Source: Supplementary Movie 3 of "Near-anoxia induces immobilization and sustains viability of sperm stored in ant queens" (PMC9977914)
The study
Ant queens mate only at the start of adult life and keep sperm for years in a storage sac, the spermatheca. The authors measure oxygen there and test how oxygen, inhibitors of energy metabolism and pH affect sperm taken from mated Crematogaster osakensis queens.

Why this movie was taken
It belongs to the sperm preservation tests. Sperm from spermathecae were kept in anoxic PBS (oxygen removed with sodium sulfite) for 2, 4 or 8 h. A 5 µL sample was put on a slide under a coverslip with a 0.5 mm spacer, then 30 µL of aerobic PBS was added. Imaging is differential interference contrast, with no fluorescent marker; the blue tone is not a signal. One view is shown at a time, with on-screen labels giving the storage time and condition; pink text ("+ PBS", "Aerobic condition") marks footage after aerobic PBS was added. The first frame is labelled anoxic, 2 h; the last, 8 h then aerobic. Scale bar 50 µm. Frame interval and playback speed are not stated.

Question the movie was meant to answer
Do sperm move in anoxic PBS and after aerobic PBS is added, and does this depend on storage time?

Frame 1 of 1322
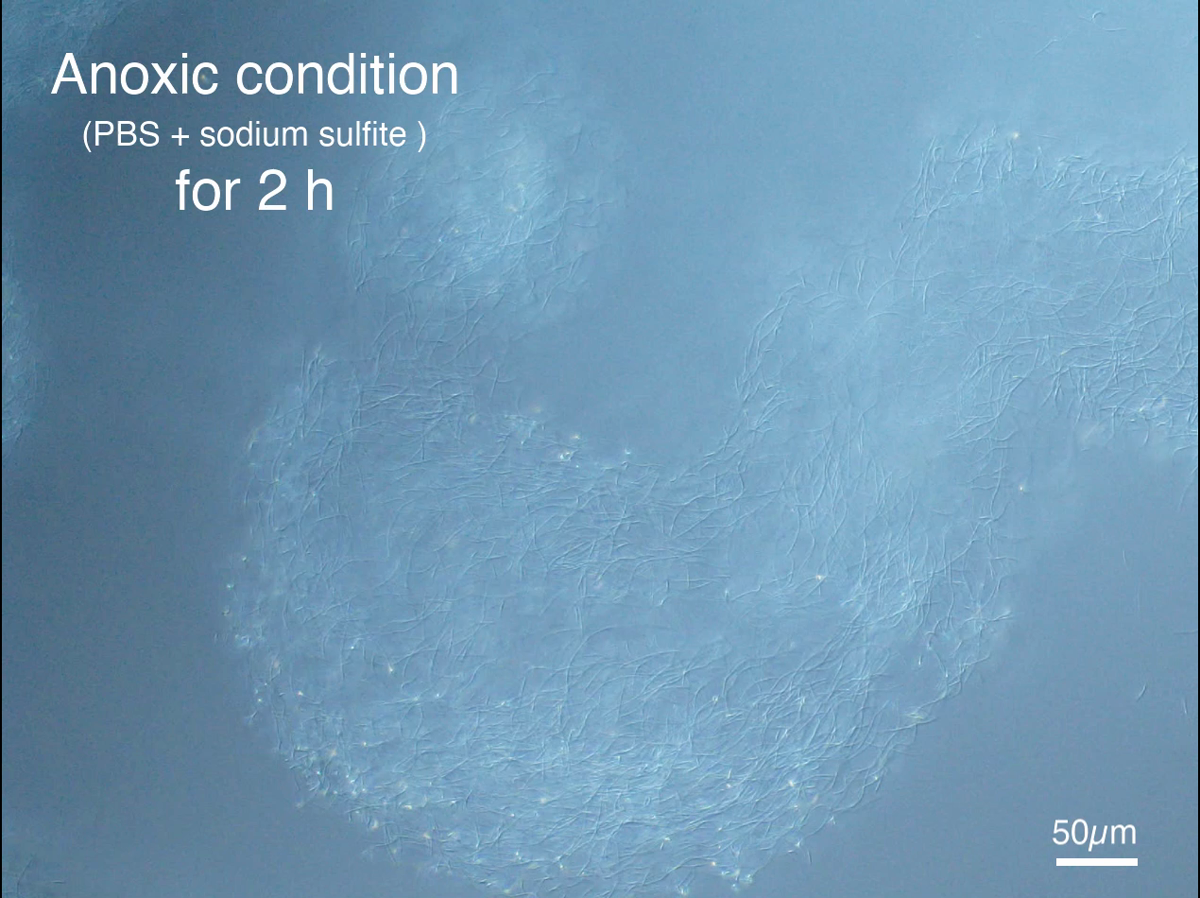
These are sperm from a mated ant queen's spermatheca, still held together as a dense mass: hundreds of fine, thread-like cells overlap in loose, locally aligned swaths, while very few lie free in the surrounding PBS. Each thread is a sperm cell, mostly flagellum. In insect sperm generally, a slim head carries the nucleus, and the long tail houses an axoneme flanked by mitochondrial derivatives. Dynein motors burn ATP to slide the axoneme's microtubules and bend the tail; the ATP can come from respiration, which needs oxygen, or from glycolysis, which does not.

A queen never remates, so her sperm must survive for years, and resting in low oxygen could plausibly save fuel and limit oxidative damage. The experiment asks whether sperm deprived of oxygen stop beating, and whether restored oxygen restarts them or long anoxia leaves them unable to respond.

Here the sperm have had 2 h without oxygen. Individual tails are sharply resolved as gently curved threads and the mass has a distinct border, with no obvious sign of wholesale breakdown. That fits quiescent cells, but one frame cannot show whether they are beating or alive. The bright specks along the border are probably sperm ends or tails turning through focus.

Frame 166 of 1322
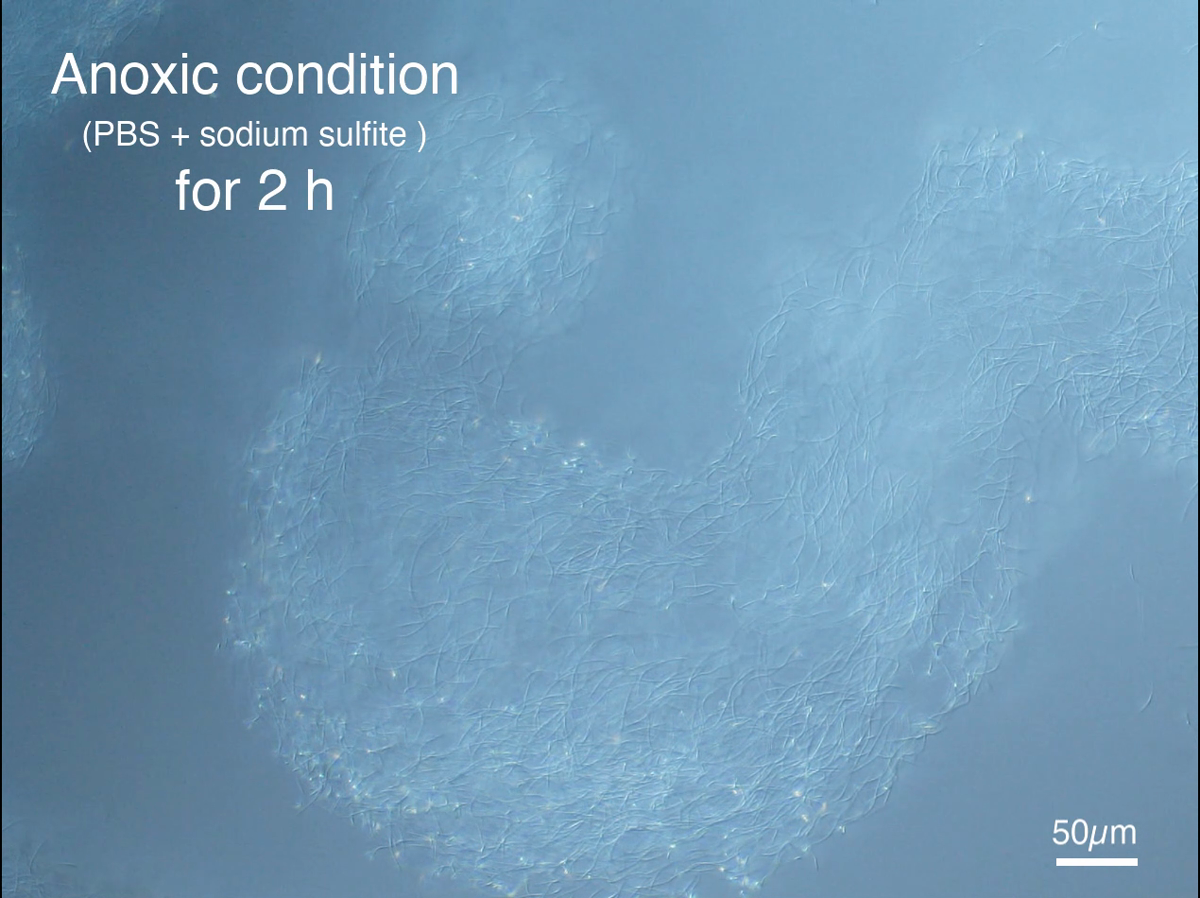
After 2 h without oxygen, the sperm show no sign of swimming: the mass keeps its outline, the same swaths of tails keep nearly the same curves and crossings, and no cells visibly leave its border. Beating flagella would keep redrawing that pattern and stirring their neighbours. Here the clumps only shift together by a few micrometres and change slightly in focus, and a free sperm beside the mass keeps its bend, which fits passive drift in the fluid. Faint twitching inside the dense tangle could still be missed.

Probably the axonemal dyneins are not cycling, either because ATP is short without respiration or because a regulatory signal holds them off. Plain PBS normally contains no sugar, so any glycolysis would depend on the sperm's own reserves. Sulfite itself might also inhibit movement. Stillness alone cannot separate reversible rest from death; that needs the response to aerobic PBS.

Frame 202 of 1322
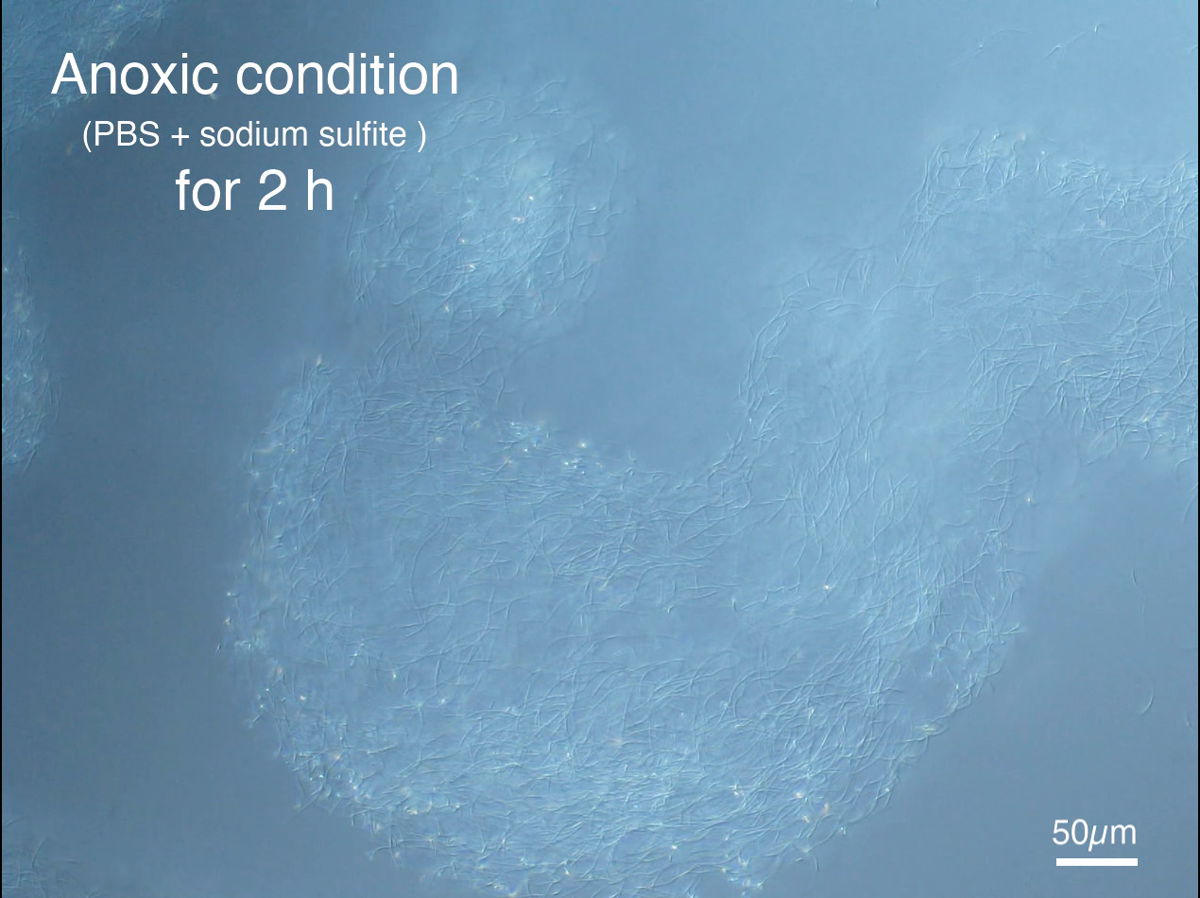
The sperm remain at rest: after 2 h without oxygen, the tails along the edge of the mass keep the same bends and crossings throughout this interval, and the free sperm nearby hold their curves. The only change is a very slight shift and refocusing of the clumps, again consistent with passive drift.

The lack of even scattered beating suggests that the block on movement is shared across the visible population, with border cells as still as those inside. Since border sperm have open fluid beside them, crowding alone is unlikely to explain their stillness; lack of oxygen, a resting state carried over from the spermatheca, or sulfite all remain possible.

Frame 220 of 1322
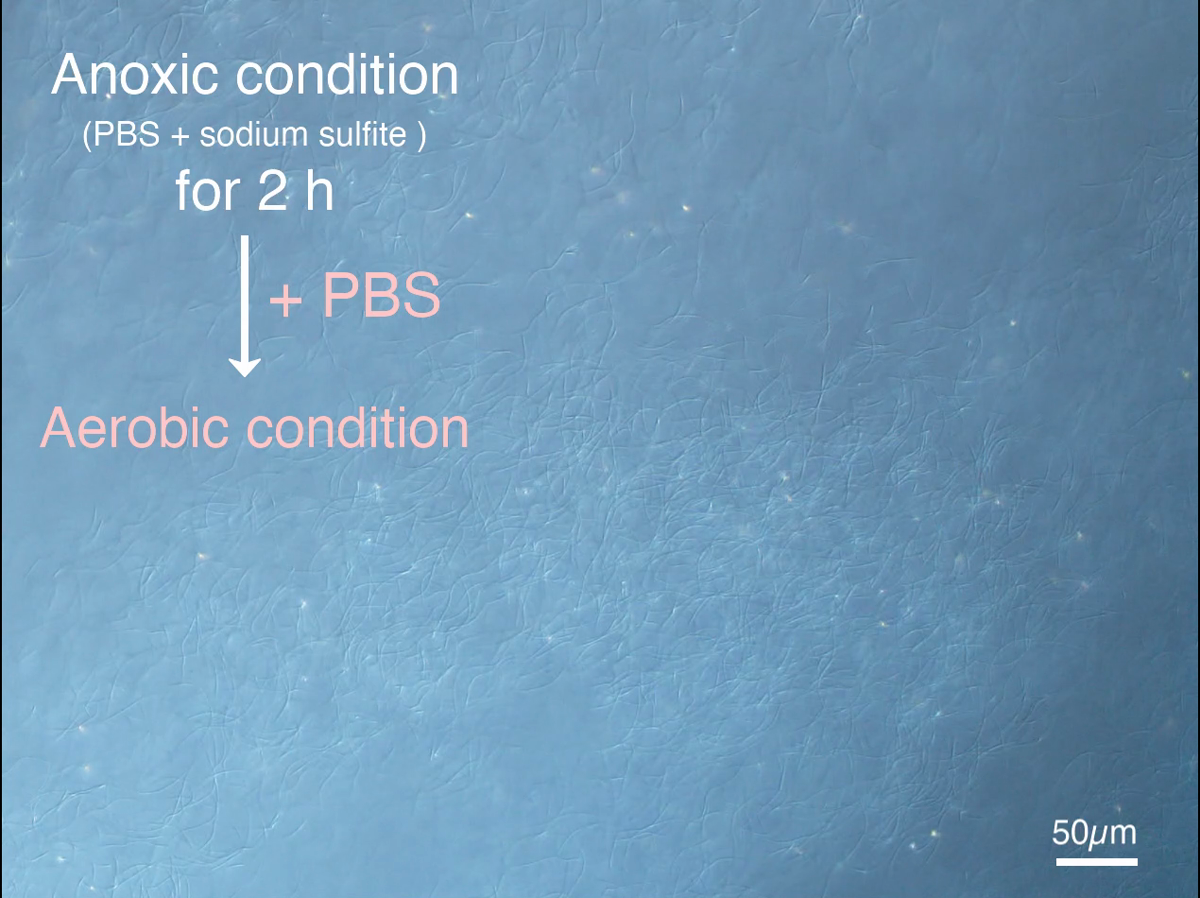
The sperm have now been given aerobic PBS after their 2 h without oxygen, and in this new footage they lie far more loosely: single curved tails spread across nearly the whole view, around a denser but ill-defined patch, where the earlier mass had a sharp border. The dispersal itself happened off camera, and this may be a different part of the sample. Reawakened tails could have pushed the sperm apart, but the inflow of 30 µL into a 5 µL sample could also have pulled the clump open without any beating.

If the sperm can respond, oxygen should let their mitochondria resume making ATP for the axonemal dyneins. The added PBS also dilutes sulfite about sevenfold, so recovery could partly reflect relief from sulfite, while leftover sulfite would consume some of the new oxygen. The first few aerobic frames are too brief to establish beating: the bright specks hold their places, and tail changes are not clear enough to call movement.

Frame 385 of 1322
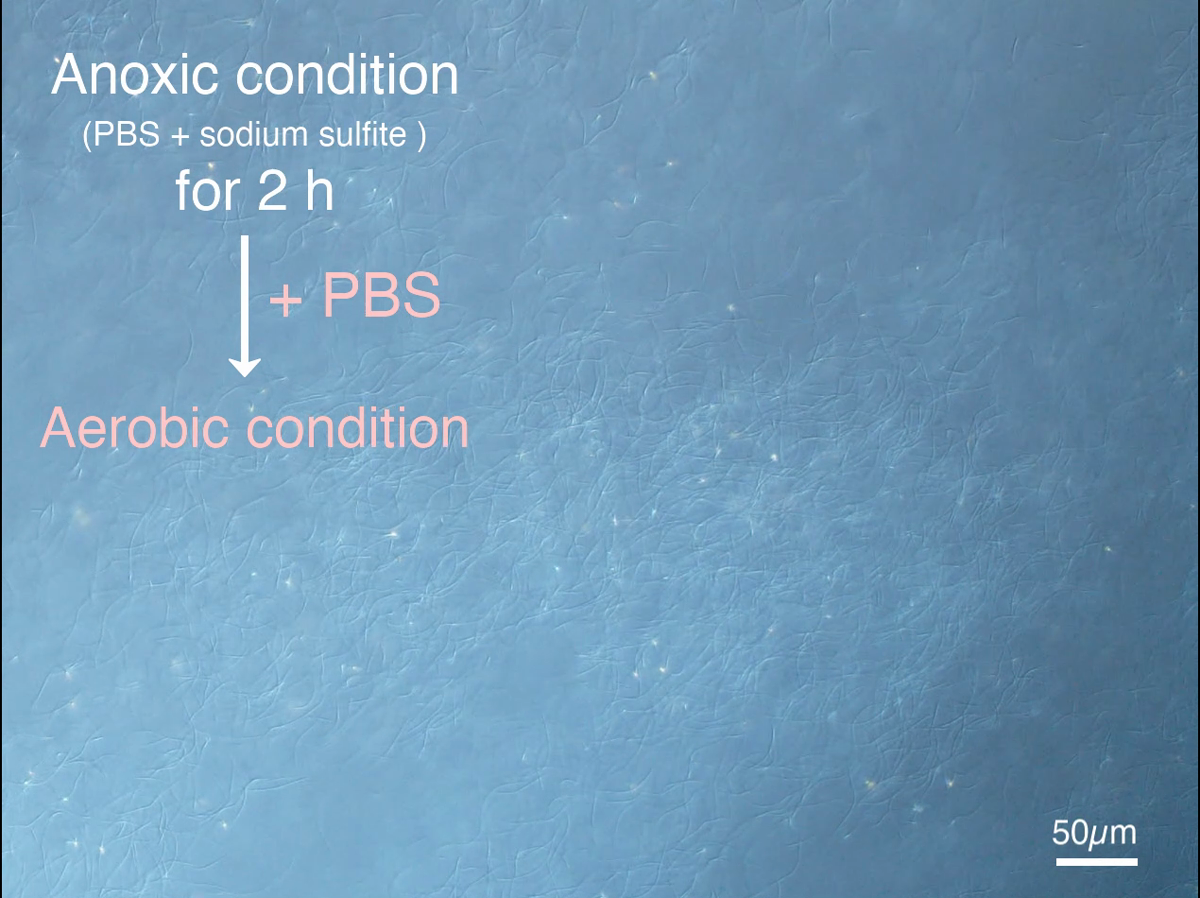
With aerobic PBS present, the sperm now appear to be beating: in the dense patch and around its edge, tail curves and crossings are repeatedly replaced, whereas in anoxia they kept the same pattern. Flow alone is an unlikely cause, because several bright specks among the tails drift only slowly while neighbouring tails change shape. Focus drift may add to the change. The sperm do not visibly spread further, and the patch stays in roughly the same place, so they are probably bending and sliding past one another with little collective progress.

Recovery would mean that the anoxic stillness after 2 h was reversible rest in many of these cells, not death. Renewed mitochondrial ATP for the dyneins is the simplest explanation, but diluted sulfite remains an alternative. Individual sperm cannot be followed here, so neither the responding fraction nor the beat frequency can be read. Since some specks persist and drift, not all are tails turning through focus, as I first suggested.

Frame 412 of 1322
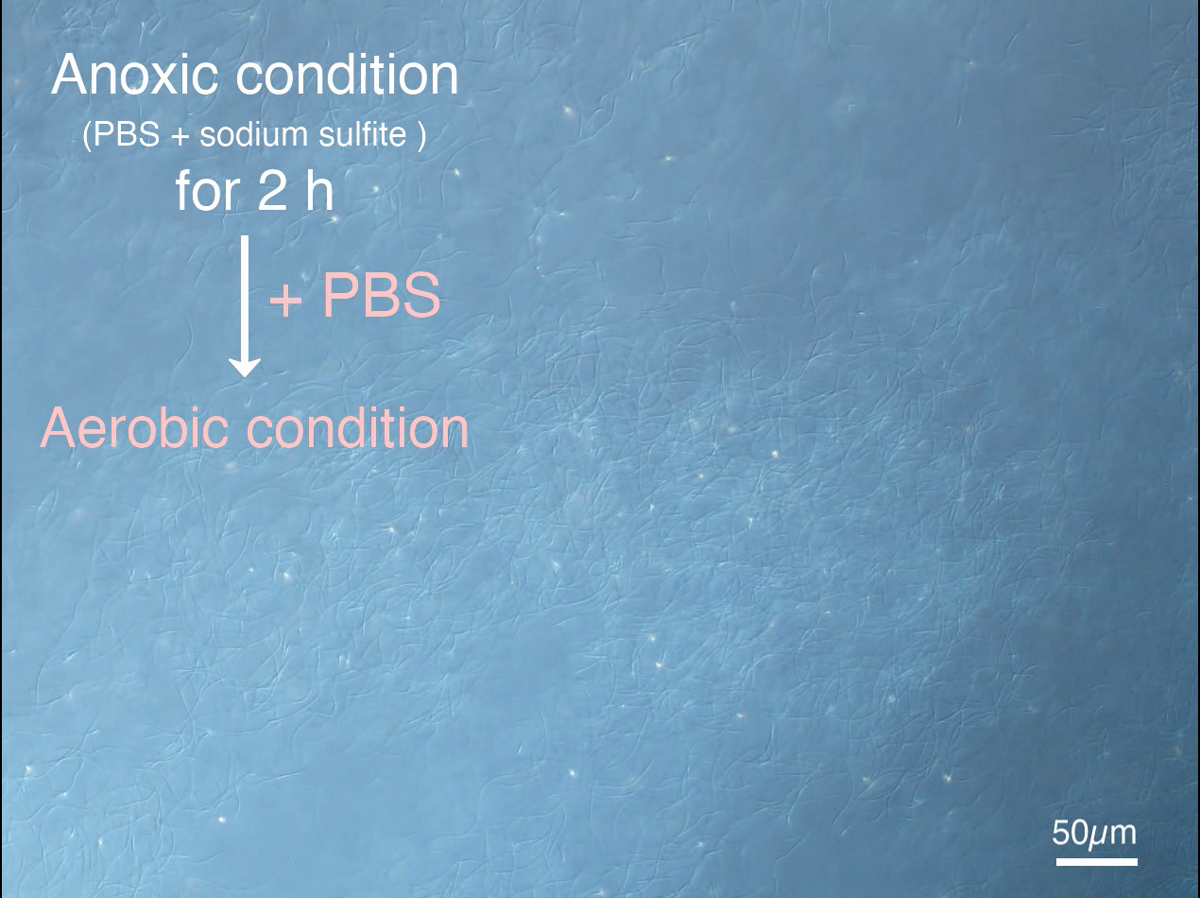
The sperm remain active in aerobic PBS: many tail curves and crossings in and around the dense patch are redrawn within a few frames, while in anoxia the pattern held through a slightly longer run of frames. Several bright specks stay almost fixed while tails beside them change, so bulk flow or a shift of the whole sample cannot easily explain this. Other specks appear or fade, as would be expected if parts of moving sperm were tilting or passing through focus.

The movement has therefore outlasted the first moments of this clip, suggesting that dyneins are being supplied with ATP continuously, probably by respiration, and not spending a small leftover store. The patch still neither spreads nor travels, so the sperm are probably undulating within the tangle, where neighbours hinder progress. Some tails change little, but whether those cells are slow, trapped or unresponsive cannot be told. Sulfite dilution remains an alternative trigger.

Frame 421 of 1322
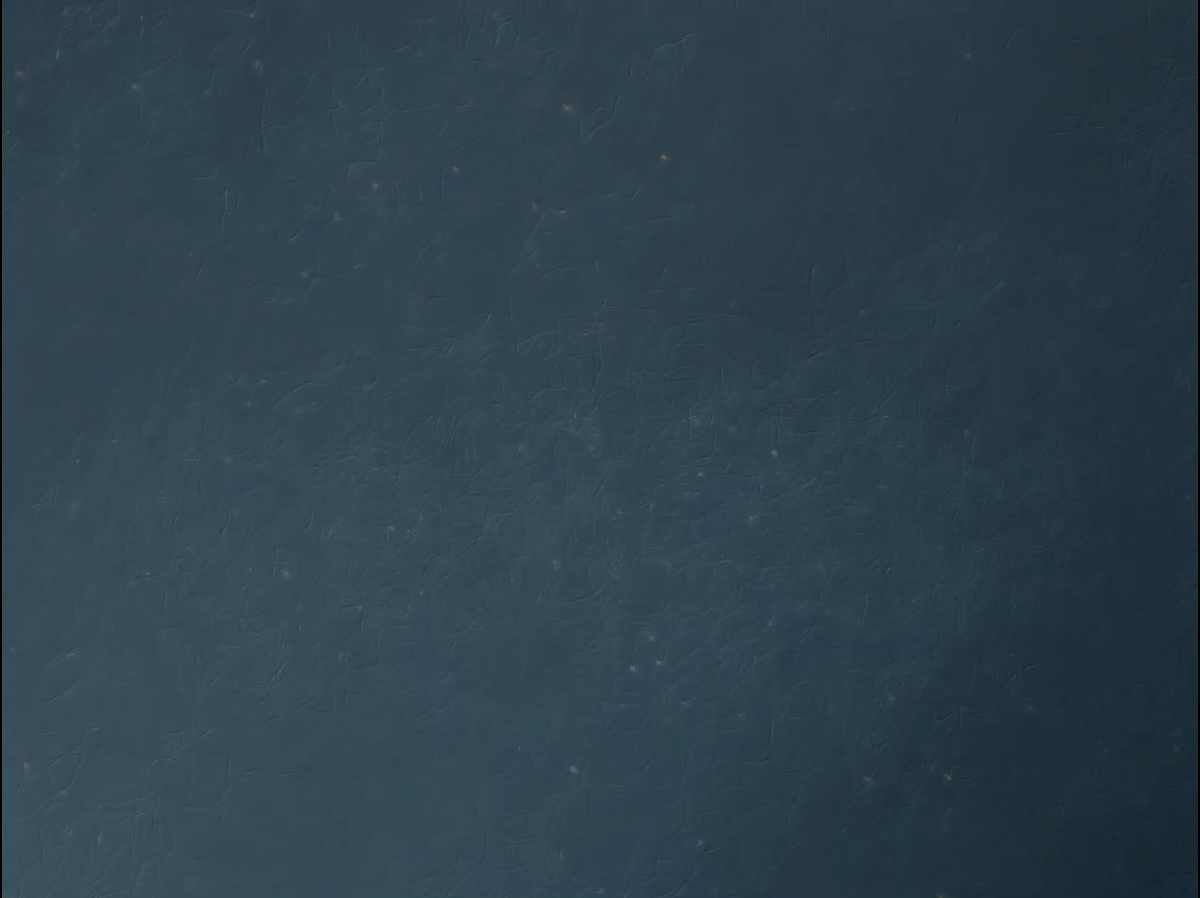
The sperm show no detectable change in behaviour here: the clip is fading out, so the thinning of the visible tails reflects lost contrast, not cells leaving, breaking down or stopping. The loose tangle stays where it was and the bright specks among the tails hold their positions, so there is still no sign of bulk flow or of the sperm dispersing together. Some tail curves seem to differ as the view darkens, but the fading makes this too weak to count as fresh evidence of beating.

The 2 h test therefore ends without showing the sperm tire or return to rest, and how long the recovered activity lasts remains unknown. Longer storage would test the sperm harder: without respiration, falling ATP could eventually compromise ion pumping, membranes or mitochondria, so that restoring oxygen would no longer restart the axoneme.

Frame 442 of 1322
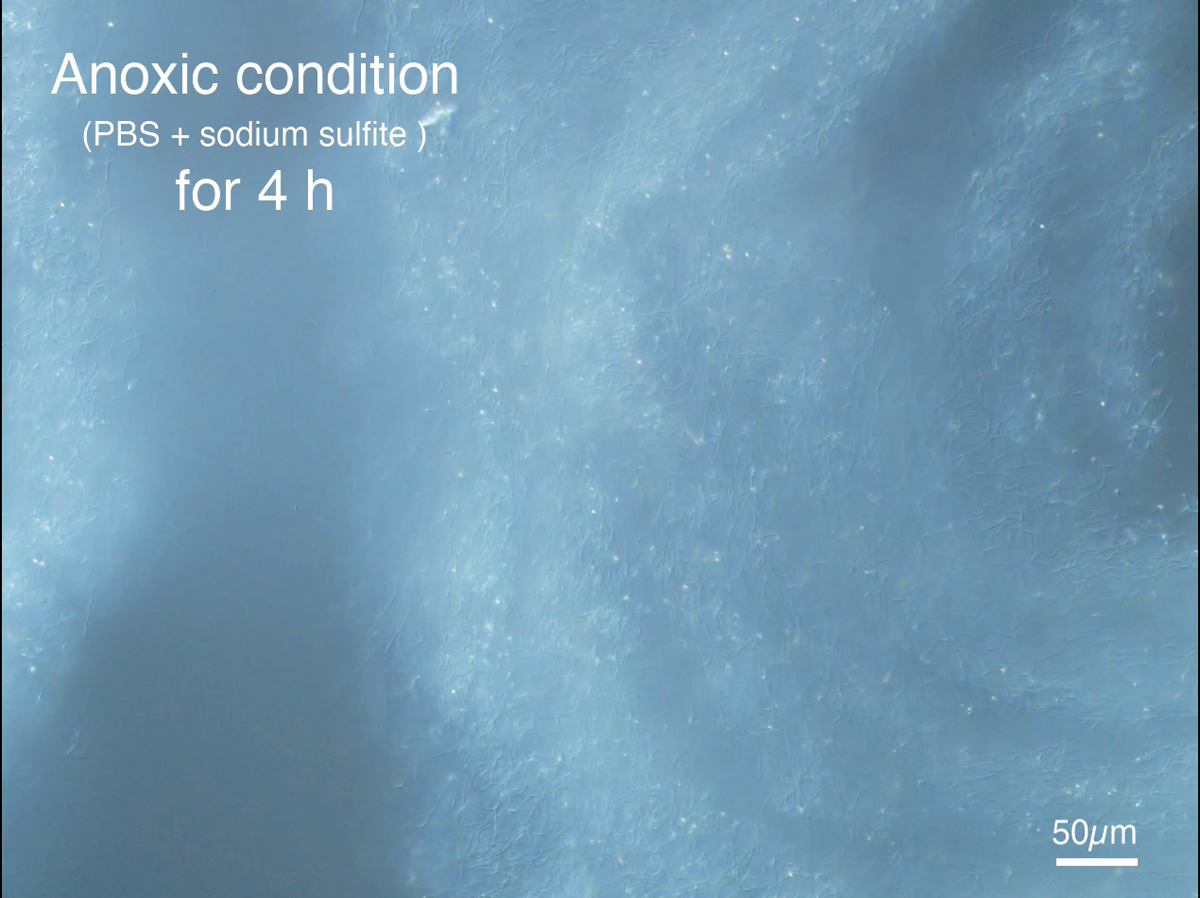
These are different sperm, now kept without oxygen for 4 h, and in the first moments of this clip they appear as still as the 2 h sperm were before aerobic PBS. Tails along both sides of the nearly sperm-free gap keep their bends and places as the view brightens, and the bright specks beside them stay put. The run is only a few frames long, so slow or sparse beating cannot be excluded.

The sperm again lie in dense, overlapping swaths, as in the 2 h anoxic clip. Without beating, little would pull such a mass apart except diffusion and flow, although this could simply be how it left the spermatheca. Tails that are in focus still look like intact, fine threads, so doubling the storage time has not caused obvious wholesale breakdown. Intact shape does not show that the mitochondria, membranes and dyneins still work; aerobic PBS will test that.

